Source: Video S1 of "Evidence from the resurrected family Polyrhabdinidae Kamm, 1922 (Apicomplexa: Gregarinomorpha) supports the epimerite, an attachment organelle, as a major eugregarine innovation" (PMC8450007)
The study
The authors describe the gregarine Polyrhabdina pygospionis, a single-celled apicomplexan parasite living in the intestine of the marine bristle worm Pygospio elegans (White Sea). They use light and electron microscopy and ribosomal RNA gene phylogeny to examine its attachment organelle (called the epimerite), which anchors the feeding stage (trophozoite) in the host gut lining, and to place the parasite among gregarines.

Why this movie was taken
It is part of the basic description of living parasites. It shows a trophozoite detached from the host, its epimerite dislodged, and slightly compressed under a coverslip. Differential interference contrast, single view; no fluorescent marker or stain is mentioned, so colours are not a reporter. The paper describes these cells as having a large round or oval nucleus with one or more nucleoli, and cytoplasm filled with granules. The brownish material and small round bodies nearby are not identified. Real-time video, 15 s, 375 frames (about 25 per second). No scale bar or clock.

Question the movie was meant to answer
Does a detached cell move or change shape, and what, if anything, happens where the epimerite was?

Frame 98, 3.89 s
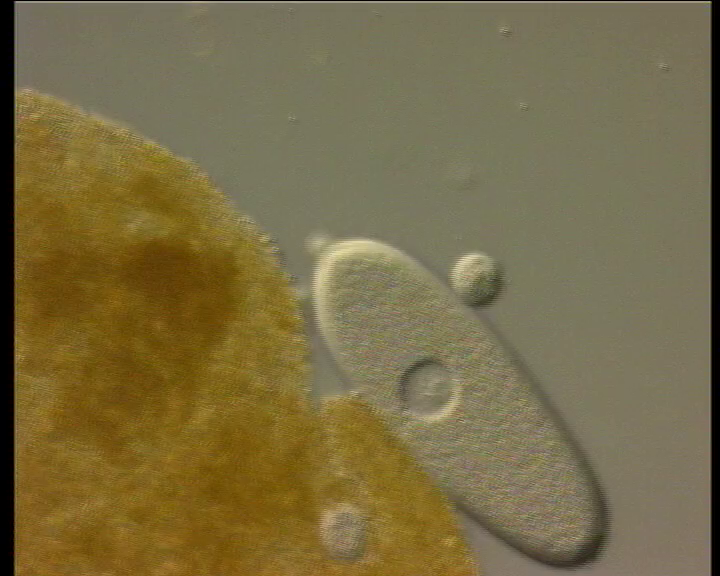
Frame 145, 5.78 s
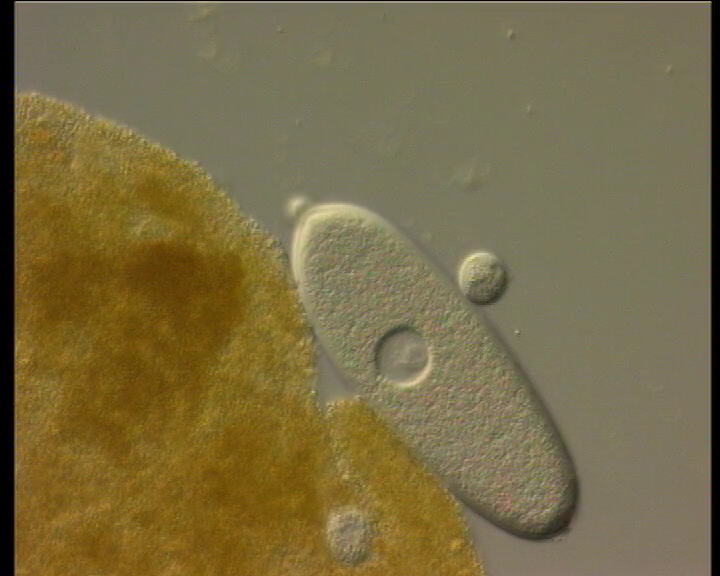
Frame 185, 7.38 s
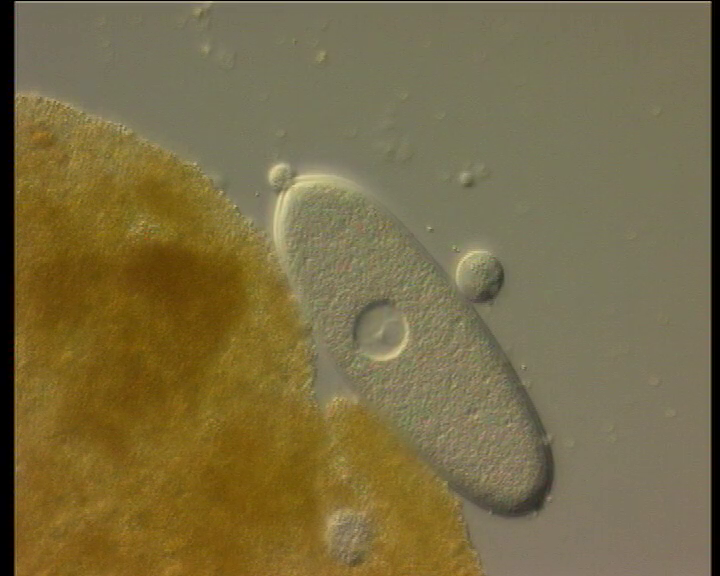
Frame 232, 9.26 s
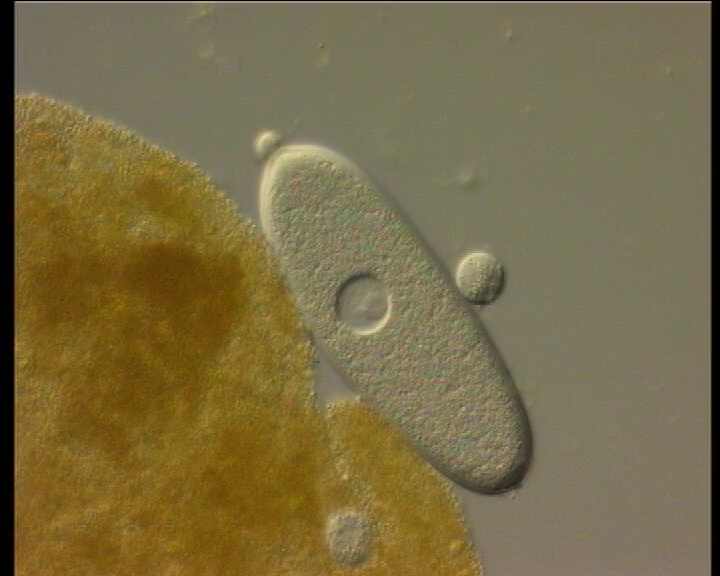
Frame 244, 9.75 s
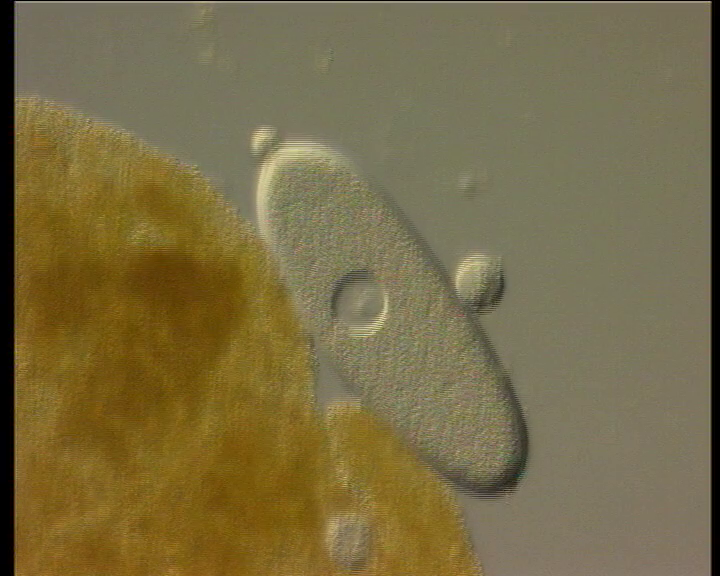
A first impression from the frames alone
A rounded bleb inflates steadily on a narrow neck where the epimerite was lost. Seen: the small irregular tuft at the start becomes a discrete knob by about 4.7-5.8 s and a larger sphere on a narrow junction by 15 s. Its tip moves out by about 3% of body length in all. Growth continues at steady focus after about 10 s, while the small round body keeps its apparent size. No granules disperse. Inference: cytoplasm is probably herniating through a small pore, bounded by membrane, at a spot that lacks the stiff inner membrane layers. Growth that is smooth and not explosive suggests a throttled outflow or a resealing response. The change within seconds is the most direct answer to what happens at the epimerite site.

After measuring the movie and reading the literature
Cytoplasm drop swells where parasite's anchor tore off
In the one cell filmed, a small rounded drop at the front of a detached gut parasite really does grow, and the paper's own video legend says this is cytoplasm flowing out where the anchoring organelle was lost.

The cause of this growth cannot be tested here: the film has one cell, no membrane marker and no uncompressed control. What can be tested is whether the knob grows.

The feeding stage of Polyrhabdina pygospionis anchors in the worm gut by an epimerite. Here the anchor has been torn away and a rounded knob sits on the leading pole. In this one cell of one, it grows. A blurred-sphere fit that separates focus from size gives a diameter of 26.8 px in frames 172-186 and 31.3 px in 355-375, at similar sharpness. From frame 252 it widens by 0.58 px/s, and a model-free rim measure gives 0.51 px/s, while the small round body beside it changes by 0.05 px/s. Artificial blur shifts the fit by at most 1.2 px. Once the cell is still, the knob's edge goes on advancing in frames 326-350 at 0.94 px/s, against 0.07 for the round body.

Several results narrow the claim. Before about frame 166 the knob is out of focus; the fits there are invalid and even fall, so the first reader's growth from frame 98 and the early change from tuft to knob are unmeasured or partly focus. In the last second the measures disagree: the fit still rises, rim width is flat, and in the edge test the control moves as well. A late plateau is therefore not excluded. The narrow neck is glimpsed near frames 173-187, but its width is unresolved.

Outflow of cytoplasm through the wound is the best reading, and it is the authors' own. Their legend says that cytoplasm is flowing out in the place of the dislodged epimerite. Their text says that the front edges seem to pull together, that sometimes only a small part of the cytoplasm escapes, and that granular material probably seals the wound. Their figures show a seal-like structure, the granular material, and the inner membrane complex ending at the organelle base. The nearest other paper, on Ancora sagittata, already reports a small cytoplasm drop at the front of dislodged cells.

The first reader adds a membrane boundary and a throttled or resealing outflow. The boundary is inferred from the round outline alone, and resealing is untested. Swelling of a leftover stump remains a lesser possibility.

Gliding slows to nearly nothing over the same film, but one cell cannot link this to the leak.

Verdict: real, ordinary and reported by the source paper. What is left as new is a growth measurement from one cell.

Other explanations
1. Osmotic swelling of a leftover epimerite stump or resealed bleb, with little flow (about 10%). For: no flow through the junction was measured, and dislodged cells can keep a damaged epimerite. Against: the authors, who watched live cells, call it outflow. Not excluded by pixels.
2. Focus change only, constant knob size (about 3%). For: focus clearly changes at frames 160-187, and fits dip with defocus. Against: growth at similar sigma, steady round body, small blur bias, edge advance in frames 326-350 with a still control.
3. Rotation or tilt bringing the knob into view (about 1%). For: the cell turns while gliding. Against: edge still advances once the cell is still.
4. Host debris stuck to the pole (about 1%). Against: growth.

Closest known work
PMC8450007 (source, opened): same event, same cell, same explanation, including limited escape and probable sealing. Left as new: only a size-time measurement of one knob.
PMC5452951 (Ancora sagittata, opened): nearest other paper. Dislodging attached trophozoites made 'a small drop of the cytoplasm' appear at the front; detached cells glided. Same kind of event in another ancoroid eugregarine; no time course in the passages read.
PMC3416826 (Gregarina cuneata, opened): epimerite injury after forced separation and two detachment hypotheses; no outflow kinetics in the passages read.
PMC6391022 (zebrafish germ-cell blebs, not opened, abstract only): bleb inflation by cytoplasm inflow.

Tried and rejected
The first backward-chained sphere fit lost the knob before frame 250 and was replaced by independent pole-based fits. Fits before about frame 166 rejected: defocused, circles miss the knob. Rim-width control in frames 201-240 unstable (SD 4.3 px), not used. Edge test in frames 351-375 not used, because its control moved too. My earlier 'no plateau by 15 s' is withdrawn: rim width is flat over the last two stretches. Neck width could not be measured. Whether the leak stops the gliding cannot be tested with one cell lying against tissue.

